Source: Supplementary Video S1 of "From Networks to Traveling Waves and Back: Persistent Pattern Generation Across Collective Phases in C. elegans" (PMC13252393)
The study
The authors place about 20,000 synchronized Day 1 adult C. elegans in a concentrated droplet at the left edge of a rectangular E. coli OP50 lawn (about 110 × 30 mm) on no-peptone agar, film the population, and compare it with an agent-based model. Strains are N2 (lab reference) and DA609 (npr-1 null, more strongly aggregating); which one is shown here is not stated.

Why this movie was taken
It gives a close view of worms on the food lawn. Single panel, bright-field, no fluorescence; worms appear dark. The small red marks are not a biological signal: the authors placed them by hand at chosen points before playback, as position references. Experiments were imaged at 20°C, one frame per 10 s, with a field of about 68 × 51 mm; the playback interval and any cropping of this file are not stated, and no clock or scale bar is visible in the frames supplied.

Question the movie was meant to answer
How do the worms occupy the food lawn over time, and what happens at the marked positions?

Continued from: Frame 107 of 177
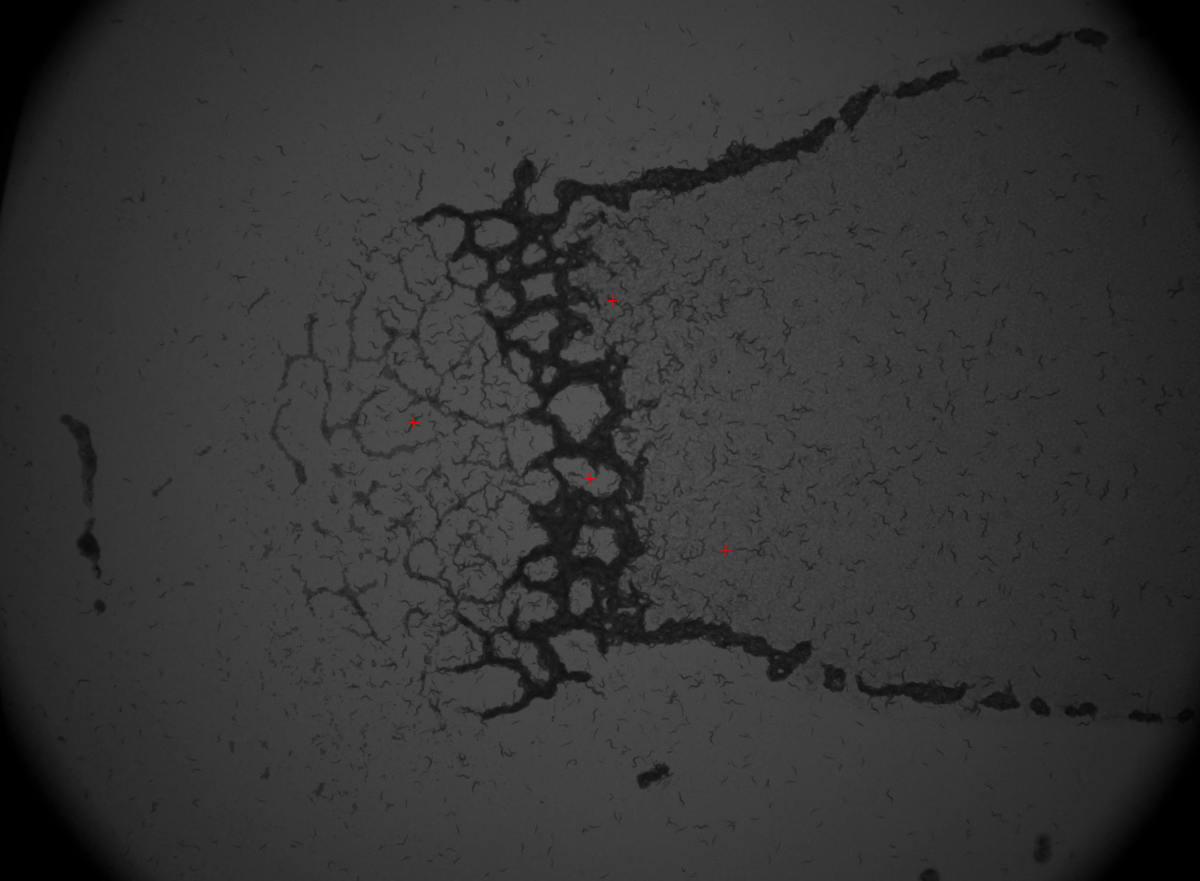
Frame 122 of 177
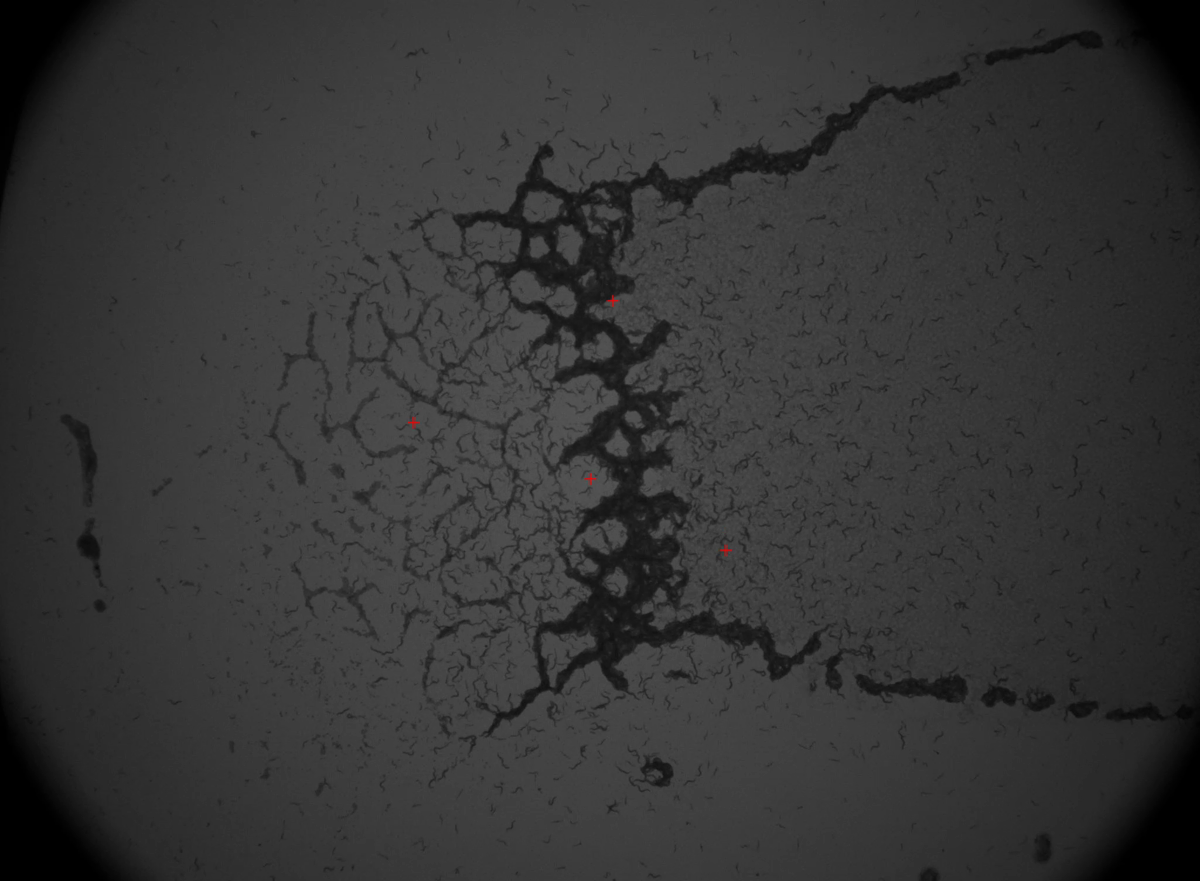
The band keeps travelling by turnover, gaining roughly two body lengths, and two marked sites now show opposite ends of the same cycle. At the nearer middle mark, worms thin the pore's rear wall to a fine chain and then abandon it, leaving the site in an open bay behind the band. This pore never fills before it opens, and its floor stays light and smooth with only single worms crossing it, which fits ground that has already been grazed. At the other middle mark, advancing lobes arrive midway through the interval and pack beside the site, where the lawn is still grainy. The farthest mark still has dispersed worms, between two and three body lengths ahead.

Several large loops open together, leaving the middle as lobes joined by narrow necks, while front fingers close new small pores. One rear corner loses its arches and keeps a thin spur; at the opposite corner, worms bridge the notch with loops. The off-food clump opens into a ring and sheds worms, so it contained live animals.

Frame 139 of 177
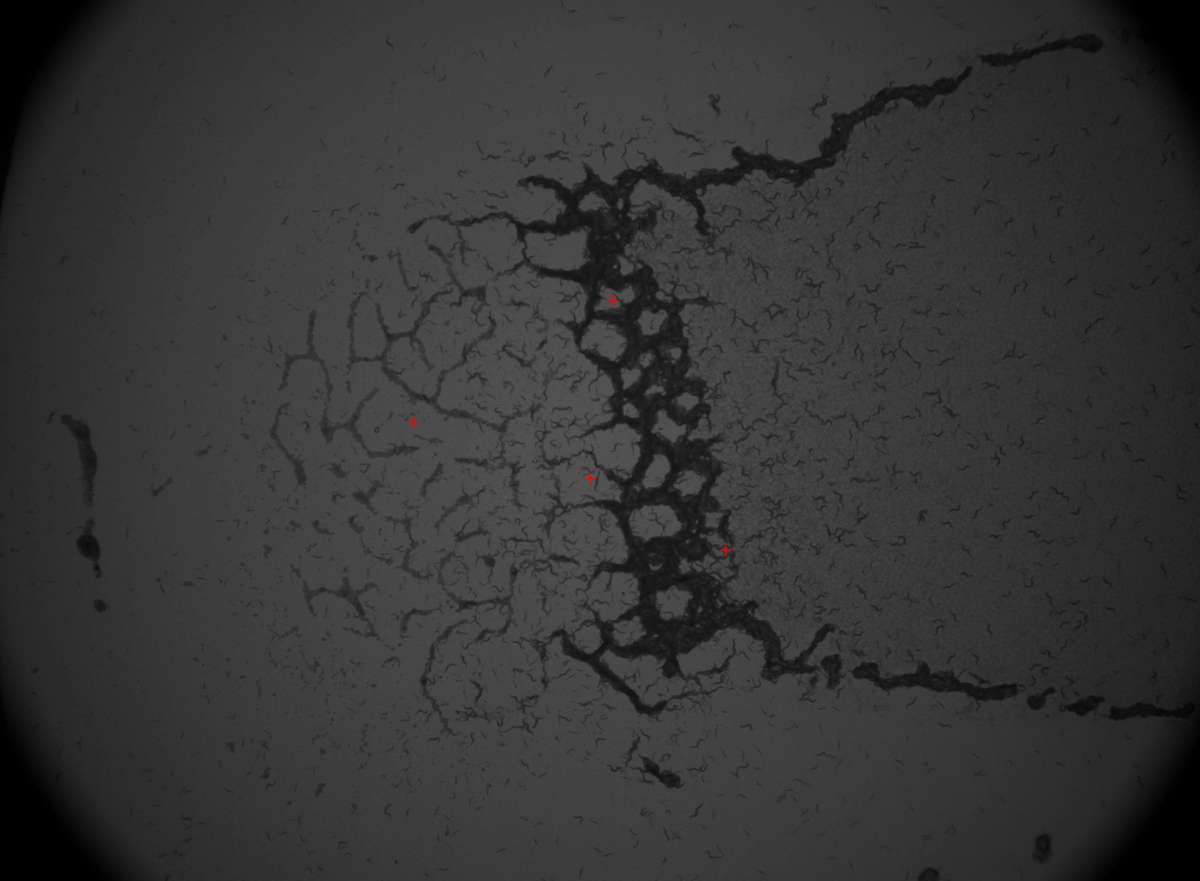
The band keeps travelling by turnover and rebuilds its middle: worms convert lobes on narrow necks into a ladder about two loops wide, while the front gains roughly two body lengths. Front fingers bend together to close new pores as rear walls open into backward spurs, so loop-making and loop-loss run side by side.

The second middle mark repeats the first's sequence. Its site becomes an open bay, flanking lobes seal it into a pore about midway, and the pore then stays unpacked while worms build new loops ahead, shifting it toward the rear. The ground in the bay loses its grain and lightens around the time it is sealed, so worms at the leading edge have probably eaten the food there. That would explain why few stop in the pore, though oxygen could act too. Worms reach the farthest mark late, placing it at the leading edge. The first middle mark is left among trailing worms, while the pale strands around the nearest mark stay in place.

Worms thin the lagging corner loops into arches, and at the opposite corner abandon the old spur while drawing out another. One border strand sends a finger inward. The off-food ring collapses into a short, shrinking clump.

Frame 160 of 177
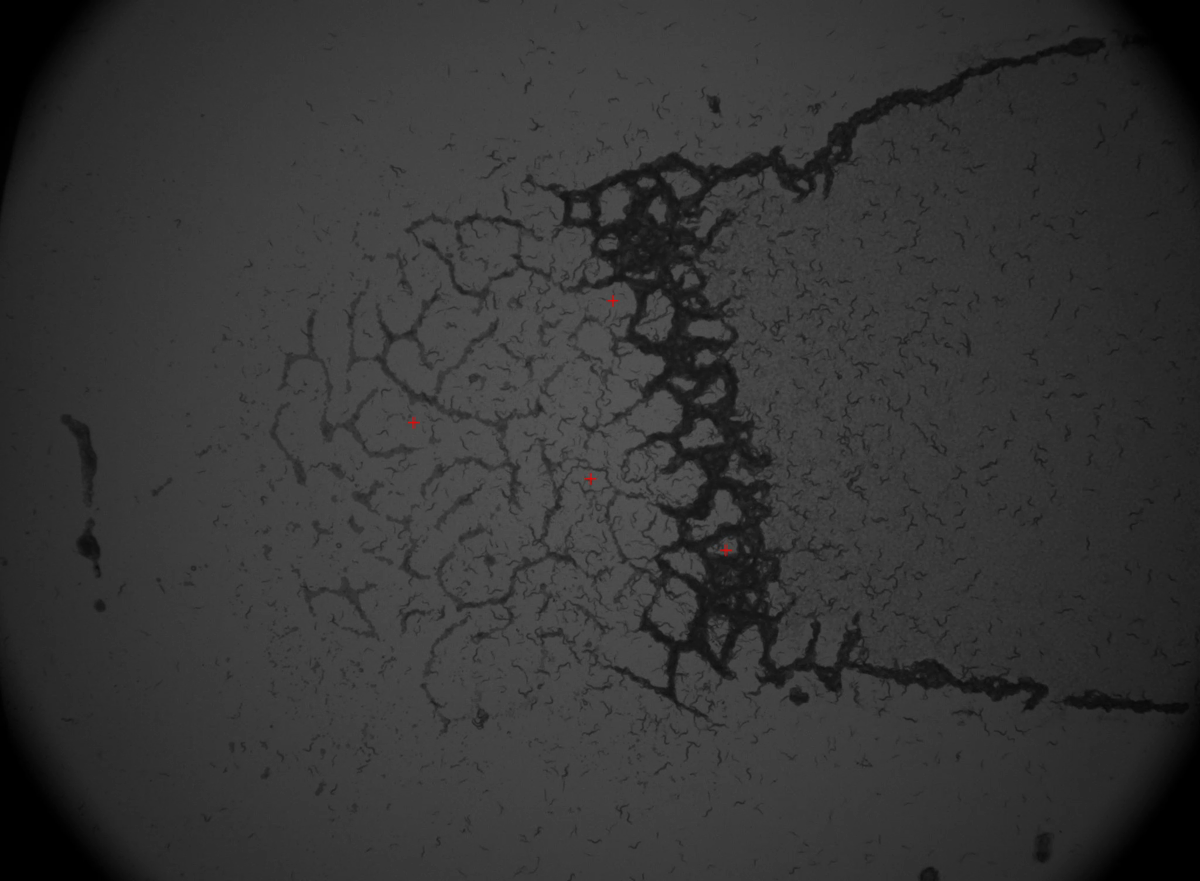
The band keeps travelling by turnover, gaining roughly two to three body lengths, while its middle slims from a two-loop ladder to little more than a single row. Rear walls open into backward spurs as front fingers rebuild the leading side, so arrival again lags departure there, a state in which the band has narrowed before without breaking.

The farthest mark repeats the earlier sequence: worms leave the site in a forward-facing bay, flanking fingers grow past and seal it about midway, and the pore then shrinks as finely looped walls build ahead. At the second middle mark, worms open the pore's rear wall and abandon the site. All four sites now show bay-sealing, so geometry of advancing fingers probably contributes to pore formation, alongside clearing of food at the leading edge.

Both corners catch up. One packs into a dense, finely pored knot; at the other, the off-food clump links with the old spur into a branched strand, then both fray. Border worms close gaps, and one strand sends several fingers inward. The oldest trailing strands do not move, as expected of material left behind, while single worms still crawl between them.

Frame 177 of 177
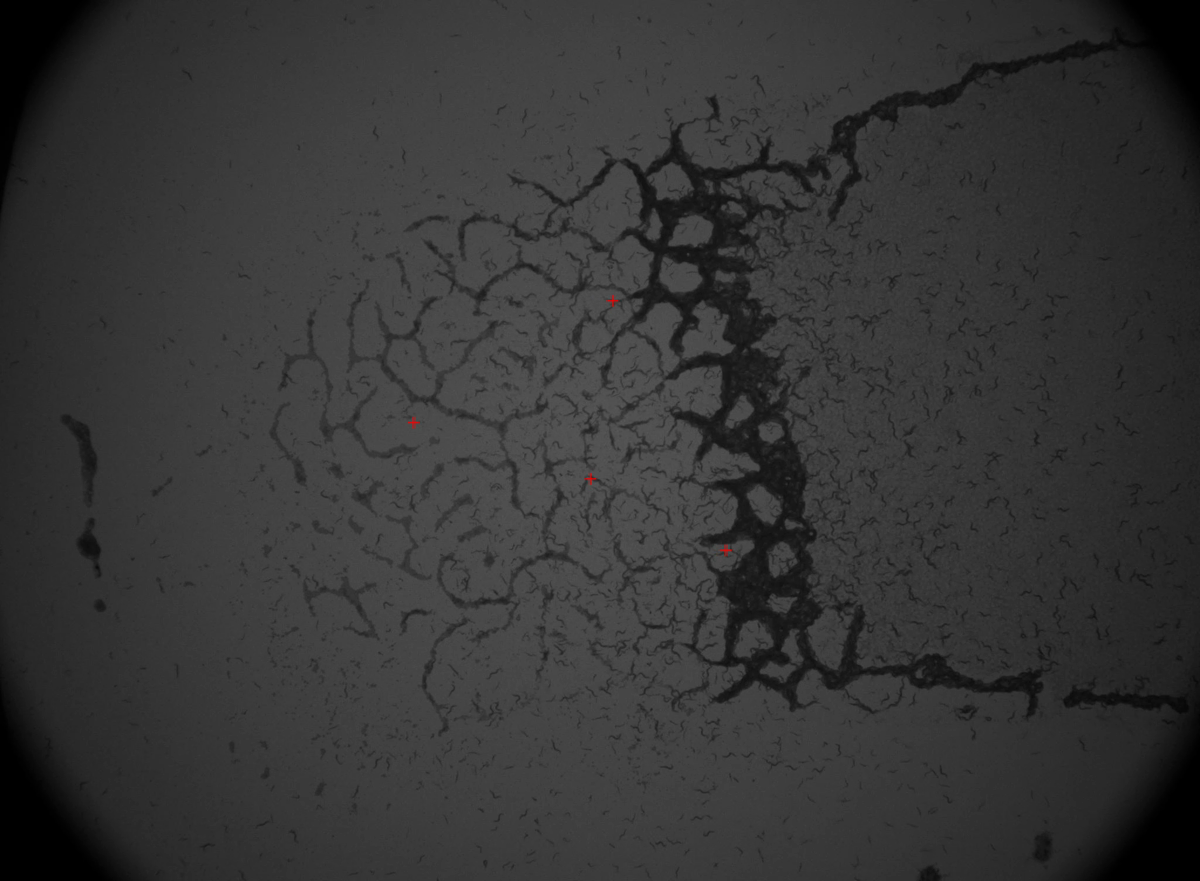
The band keeps travelling by turnover, gaining roughly two to three body lengths, and the last marked site now completes its passage. At the farthest mark, worms first enlarge the small pore, then thin and open its rear wall, leaving the site in a rear-facing bay. All four sites have thus been approached, enclosed and released without being packed over, though single worms cross them and the ground at each turns lighter. The group sweeps across the lawn and no site holds it. Depletion behind and food ahead probably drive this: the lawn ahead is still grainy, and the agar behind is smooth and light, though that is only an indirect sign of eaten bacteria.

Worms recover the slim middle again: small pores widen into round loops, then the front packs into a thicker wall while rear loops open into backward spurs. The dense corner knot loosens into large loops, so that packing was temporary. At the opposite corner, the old spur frays away and the front links with an inward border finger through an arch. Scouts remain ahead, and the oldest trailing strands stay fixed. The strain is not stated, but the looped band, border strands, scouts and trails look more like the authors' N2 recording than their compact DA609 band.

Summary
The system is a population of adult *C. elegans* in two exchanging states: a dense, looped aggregate and dispersed worms. At frame 1, worms hold the lawn's near end and side borders, with scouts ahead. By frame 39, the aggregate travels as a band: worms pack onto its front as others leave its rear. By frame 177, its front has advanced roughly 25 body lengths at a nearly steady pace while staying connected across most of the lawn. Its middle narrows and widens again (78 to 91; 160 to 177), but the packed area there falls by about a quarter between frames 39 and 177, so departure slightly exceeds arrival. The scout zone travels with the front: the far lawn fills with worms as the band nears, while density just ahead changes little. The ground turns smoother and about 7% lighter where the band has passed, probably because bacteria have been eaten. From other work, food and low oxygen slow worms, swarms consume bacteria as they cross a lawn [PMC7202895], and cluster movement starts with local food depletion [PMC6522220]. Depletion would then release rear worms while fresh food retains those at the front. This is probable, since the lightening is indirect and oxygen was not measured. Times are frame numbers because the playback interval is not stated.

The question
The worms occupy the lawn as a travelling network, not by uniform spreading, with scouts ahead, border strands beside it, and crawling worms and pale trails behind. Each mark goes from dispersed worms, through enclosure in a pore, to release behind the band. The nearest is enclosed by frame 17 and released by 53. The nearer middle mark is reached by 91, sealed by 107 and released by 122. The other middle mark is reached by 122, sealed by 139 and released by 160; the farthest is reached by 139, sealed before 160 and released by 177. The authors' legend says that the marks were placed on apparent gaps and stay unvisited. The movie supports this for the packed aggregate: a typical swept place spends about 25 frames under it, while the marks are at most bordered by it. Single worms do cross them, and their ground lightens. Because the sites were chosen as gaps, they do not represent the whole lawn. Why gaps form is only partly answered. The strain is unstated, though the pattern looks more like the authors' N2 recording than their DA609 one. Individual paths remain unknown.

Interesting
First, pale strands behind the band keep the same shape for a hundred frames or more, from about frame 78 to 177, while worms crawl among them. They lie where rear walls and chains last stood, and look smoother and paler than packed worms, so they are probably left-behind material such as eggs or debris, or possibly quiescent animals. I am confident of the persistence, not the identity; high magnification and an egg-laying-defective strain would test it.

Second, advancing arms seal bays into pores that stay unpacked, seen at all four marks, and the ground lightens as the front surrounds each site. Early grazing at the leading edge, finger geometry or local oxygen could explain this. The pattern is fairly certain, the cause is not; fluorescent bacteria, oxygen imaging and altered ambient oxygen could separate them.

Third, border strands remain ahead of the band but largely vanish behind it, suggesting that the edge stops holding worms once nearby food is gone. Recruitment into the band is an alternative, and inward fingers support some of it. I am moderately sure of depletion; tracking labelled border worms on lawns of killed, fluorescent bacteria of varied density would help.

